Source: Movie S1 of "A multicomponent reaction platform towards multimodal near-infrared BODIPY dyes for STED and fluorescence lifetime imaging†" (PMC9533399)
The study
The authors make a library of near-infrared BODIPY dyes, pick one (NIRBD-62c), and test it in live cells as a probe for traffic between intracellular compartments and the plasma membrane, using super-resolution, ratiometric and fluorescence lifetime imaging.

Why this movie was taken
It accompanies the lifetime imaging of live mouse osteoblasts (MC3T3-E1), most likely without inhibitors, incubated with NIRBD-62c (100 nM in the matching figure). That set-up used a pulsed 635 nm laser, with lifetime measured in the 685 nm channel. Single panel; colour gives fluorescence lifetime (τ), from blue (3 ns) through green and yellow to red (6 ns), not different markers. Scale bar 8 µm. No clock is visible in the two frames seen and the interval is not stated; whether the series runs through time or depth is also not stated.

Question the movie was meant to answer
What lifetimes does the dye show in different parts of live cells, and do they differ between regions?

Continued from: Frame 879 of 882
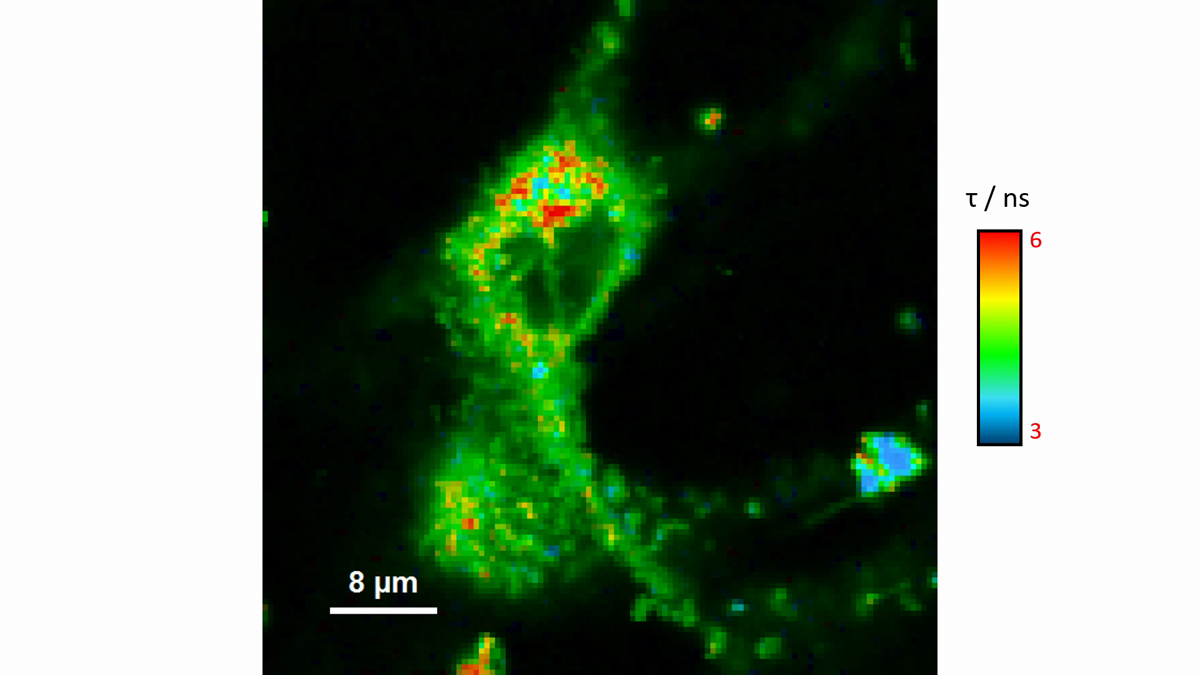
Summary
Osteoblasts constantly exchange membrane between their surface, endosomes, Golgi and lysosomes. NIRBD-62c has already stained these cells at frame 1, and its lifetime reports the dye's surroundings, not simply its amount. From frames 1 to 879 (no clock is shown, and the image is renewed only about once in 15 frames), most cytoplasm stays near 4–4.5 ns. Pixels of 5–6 ns concentrate beside both nuclei at first; this lasts in the upper cell and weakens in the lower one. Sites near 3.5 ns recur within the upper cell's cap and, increasingly from about frame 421, at one spot below its nucleus. Thin strands come and go at the cell edges, while dye-loaded bodies outside the cells move and change apparent lifetime.

The main lasting change is gradual. The lower nucleus has about 40% of the neighbouring cytoplasm's signal at frame 1, about 70% at frame 451 and the same signal by the end. The lower crescent loses about two-thirds of its 5–6 ns pixels, lines sharpen across the upper nucleus, and a spike beside the cap disappears. The thin periphery loses about two-thirds of its displayed signal, while the thick cytoplasm between the nuclei loses about one-sixth. Bleaching alone would dim both alike, so the imaged plane probably rose in the cells, with cell rounding as an alternative. I saw no complete transport event between compartments.

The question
The movie answers partly. Lifetimes do differ between regions: about 4–4.5 ns in most cytoplasm, 5–6 ns enriched beside the nuclei, and about 3.5 ns at small sites. The upper cap's contrast lasts the whole movie, with nearly as many 5–6 ns pixels at the end as at the start, and frames 451, 681 and 879 show the spot below that nucleus. The body on the process has a 3–3.5 ns core throughout. The lower crescent is less secure because it weakens steadily. Without organelle markers, decay curves or photon counts, the movie cannot name the compartments, explain their lifetimes or give precise values. Dim regions and single pixels are least reliable.

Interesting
1. The upper cap mixes 5–6 ns pixels with roughly 3.5 ns patches. The patches become about twice as common between frames 451 and 681, then return to their opening number by the end. Late endosomes or lysosomes may move among Golgi membranes, with crowded dye shortening the lifetime; self-quenching of a probe in model membranes can be measured by lifetime imaging [PMC9986866]. I am confident of the mixture and fairly confident of the rise and fall, but not of its cause. Golgi and lysosome markers, plus a dye-concentration series, would test this.

2. The lower nucleus becomes covered, thin edges fade and processes look more beaded. The study's second movie, of other cells, also fades, by nearly half, and one of its nuclei becomes less distinct, so a shared effect such as focal drift with bleaching is more likely than an event in these two cells. Light or dye stress causing contraction in both is still possible. I am confident of the change, less so of its cause. Focus-locked z-stacks at several laser doses, with undyed controls, would separate these.

3. A fine stained line crosses the lower nucleus early, and lines across the upper nucleus emerge from about frame 200 and sharpen to the end. The gradual emergence fits existing folds coming into focus, although new folding is possible. Nuclear-membrane invaginations range from surface folds to tubules that can cross the whole nucleus [PMC9243388], but folds in overlying membrane would look similar here. My confidence is moderate. Lamin and ER markers with high-resolution z-stacks would decide.

